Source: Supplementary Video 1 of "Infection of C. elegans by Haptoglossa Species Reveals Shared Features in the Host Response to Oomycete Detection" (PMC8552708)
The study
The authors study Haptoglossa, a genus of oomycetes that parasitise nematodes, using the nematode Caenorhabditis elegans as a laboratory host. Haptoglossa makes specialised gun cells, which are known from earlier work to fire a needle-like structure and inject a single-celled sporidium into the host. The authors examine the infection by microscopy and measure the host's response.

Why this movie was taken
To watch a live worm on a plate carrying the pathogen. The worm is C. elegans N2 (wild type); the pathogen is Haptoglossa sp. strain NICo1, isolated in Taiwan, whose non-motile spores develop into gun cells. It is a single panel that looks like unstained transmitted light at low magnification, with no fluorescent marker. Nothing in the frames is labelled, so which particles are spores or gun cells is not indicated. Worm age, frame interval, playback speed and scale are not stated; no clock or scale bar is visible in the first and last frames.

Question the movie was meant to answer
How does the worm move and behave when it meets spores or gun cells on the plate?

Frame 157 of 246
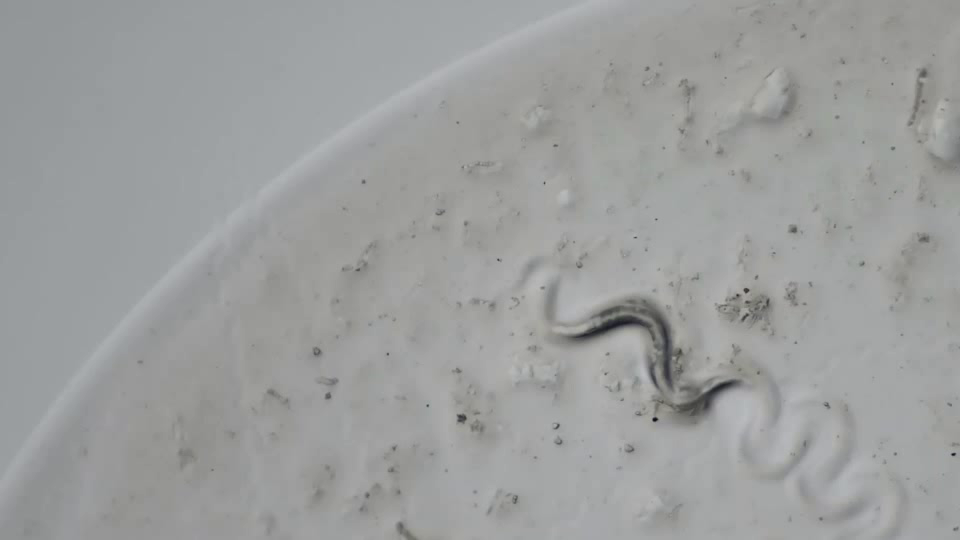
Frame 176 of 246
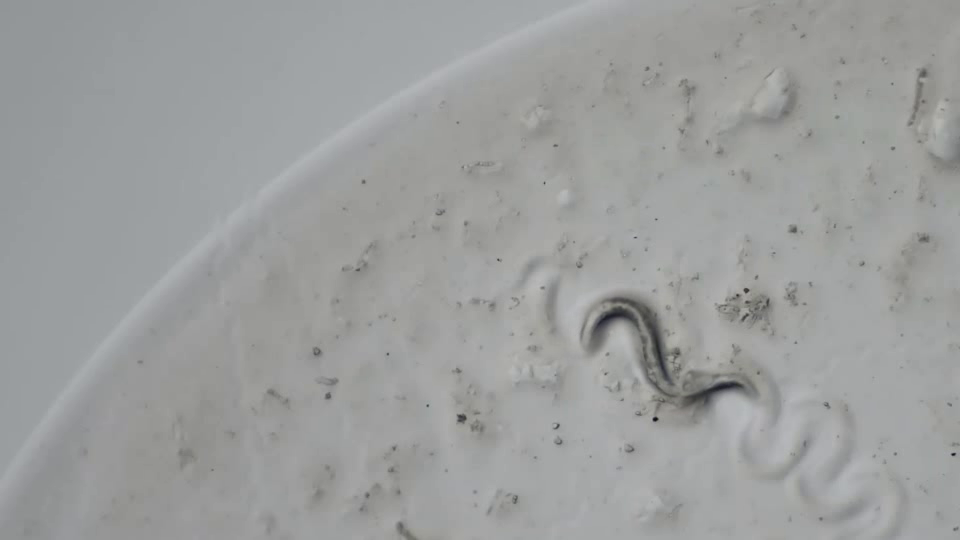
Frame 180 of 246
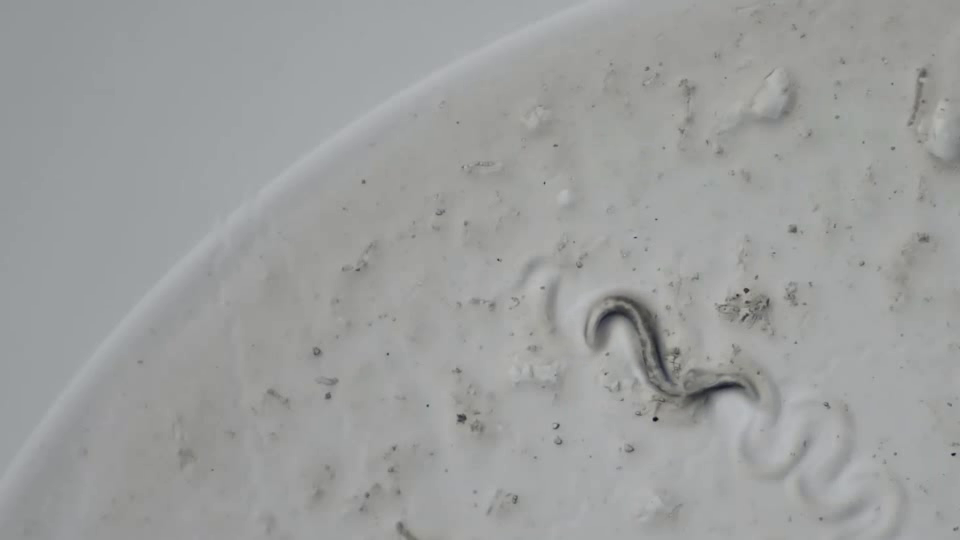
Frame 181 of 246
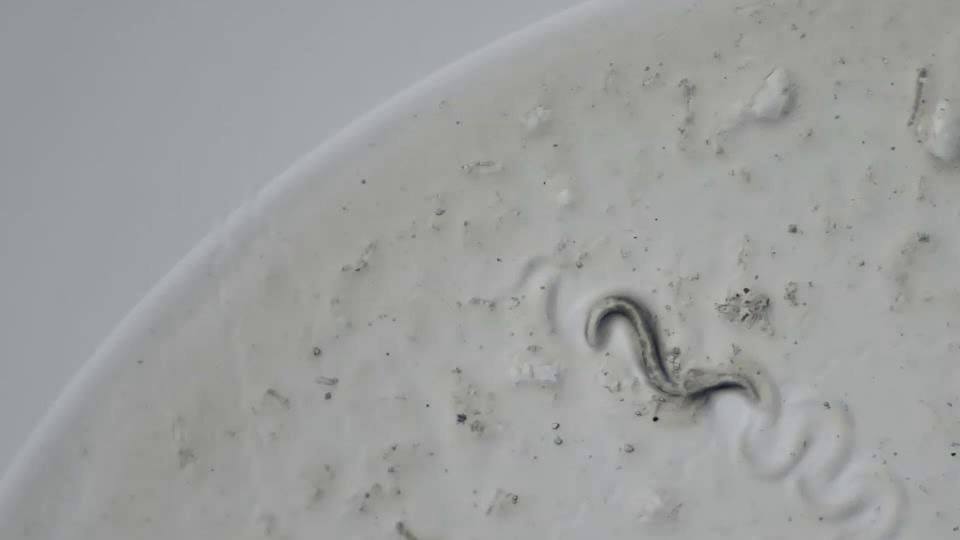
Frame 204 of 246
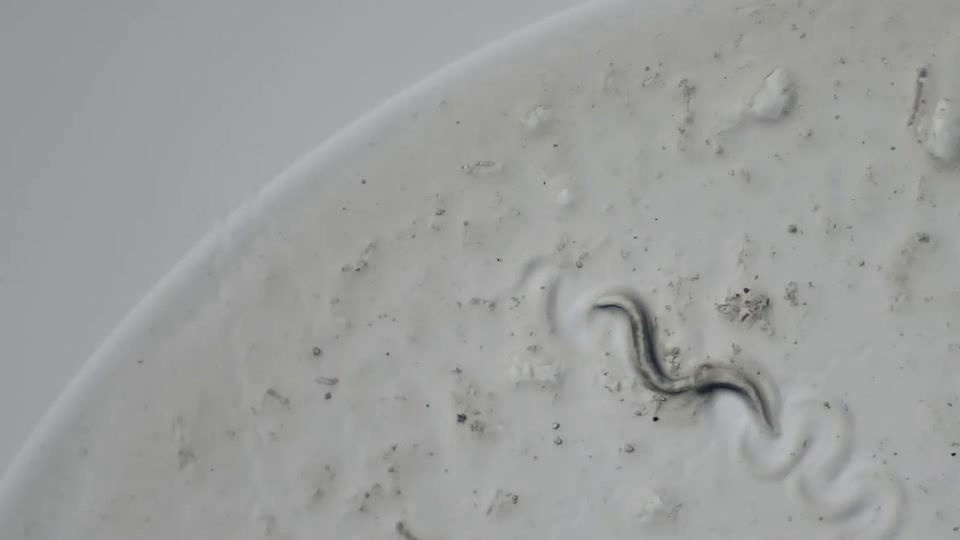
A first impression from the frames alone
Backing gathers clump material into a heap that stays on the trunk. The clump stays in place while the body crawls forward across it. During backing, material heaps against the trunk, moves tailward relative to fixed grains nearby, and ends as a pale heap straddling the body behind its middle, while the original site is thinner. Because Haptoglossa spores cannot move (background), a reversal that picks up particles could prolong contact with the cuticle or spread them (inference). The one-sided pickup may reflect ploughing, a sticky film, or attachment to the cuticle. No particle is identified.

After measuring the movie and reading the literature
Backing worm ploughs surface film into a heap
In the one reversal filmed, a worm backing over a soft tan patch bunched up surface material that at first lagged behind its body and then moved with it as a small heap near mid-body; whether the heap contains the parasite or sticks to the worm was not tested.

What cannot be settled comes first. This is one heap in one reversal of one worm, with no control plate, no identified particle and no later travel. Whether the heap holds parasite, sticks to the cuticle or depends on crawling direction is untested.

The movement itself is real. Fixed grains hold still. When the tail re-enters a soft tan patch, around frames 122-146, a fold of surface material rises there. It becomes a cover over the hind body and finally a pale wrinkled heap across the trunk just behind mid-body. It travels about 35 px tailward in all. The patch becomes paler, though shadow and tilt may contribute.

Two parts of the first reading need correction. First, the heap does not simply stay on the trunk. Over frames 174-212 it moved 19-20 px while six body markers moved 30-41 px. Hand-drawn midlines give a larger slip, 39 +/- 5 px, so the lag is certain in direction but lies anywhere between 10 and 40 px. Over frames 212-246 heap and body moved together, 15 against 12-23 px, and midline slip was 4 +/- 5.5 px. That riding phase covers less than one body width before the film ends. Second, the discrete grains beside the track were not gathered. They were pushed aside and remain on the agar. What moved is an unresolved film.

Ploughing is the best explanation, at about 70%: a thin tail slips in, the trunk behind it thickens, and soft film is bunched. Lag followed by riding, and grains pushed aside, both fit. Sticky film, at about 20%, explains the riding phase equally well. Attached gun cells are possible in principle: the paper shows one on cuticle for H. zoospora and NICo1 spore clusters on plates. Firm attachment, however, predicts no lag. A body part is unlikely because the heap lags the body and starts off it.

The forward comparison is weak. No heap forms in frames 1-106, but most of the body had passed before filming began.

The source passages read use the video only to say that worms retract; the figures opened do not show this event. The nearest work opened is Yersinia biofilm accumulating on the head, which is adhesion without reversal. What remains new is a single instance of material bunched by backing. It is a genuine but ordinary mechanical event, with no shown role in infection.

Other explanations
(a) Sticky film or mucus adhering to the cuticle, possibly after initial slip; about 20%. For: late midline slip 4 +/- 5.5 px. Against: early lag of 10-40 px. Untested: whether it drops off later.
(b) Gun cells or spores attached to the cuticle and carried; about 5%. For: SEM of an attached gun cell in H. zoospora (Fig. 2A) and NICo1 spore clusters on plates (Fig. S2C-D). Against: firm attachment predicts no early lag; no particle resolved. The film could contain spores without being attached; untested.
(c) Part of the worm (egg, vulva, kink); about 3%. For: it ends near mid-body. Against: it lags body markers early and begins as surface material off the body.
(d) Optical or compression artefact; about 2% for the heap itself, more for the paling of the patch. Chroma is blocky, so colour was not used.

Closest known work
Nearest opened: PMC2727005: Yersinia biofilm attaches to and accumulates on the C. elegans head. Same: surface material gathers on a worm. Differs: genetically defined adhesion, at the head, no reversal. What is left as new: one instance of a heap bunched at mid-body during backing.
PMC8552708 (source; opened): same movie, retraction only.
PMC3898767 (opened): Leucobacter coats cuticle and sticks tails together in liquid; adhesive bacteria, not ploughing.
PMC4136108 (opened): worms spread bacteria, cuticle attachment mentioned; population scale.
PMC7809619 (opened): M. humicola attachment to cuticle changes after extract exposure; no mechanics of pickup.
PMC7847803 (search listing only): Drechmeria spore adhesion.
Searches in checks found no report of heaps gathered by backing; they match titles and abstracts only.

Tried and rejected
Stage drift or spliced frames (negligible). Integer template tracking (blind to slow motion; discarded). First sub-pixel tracker run gave no output; rerun in a check. R-B colour as tracer (blocky chroma). Heap as a fixed body part (lags the body early). Pickup of the discrete grains (they remain). My earlier figure of 40 px of slip as a firm value: independent markers give 10-22 px, so it is now a range.

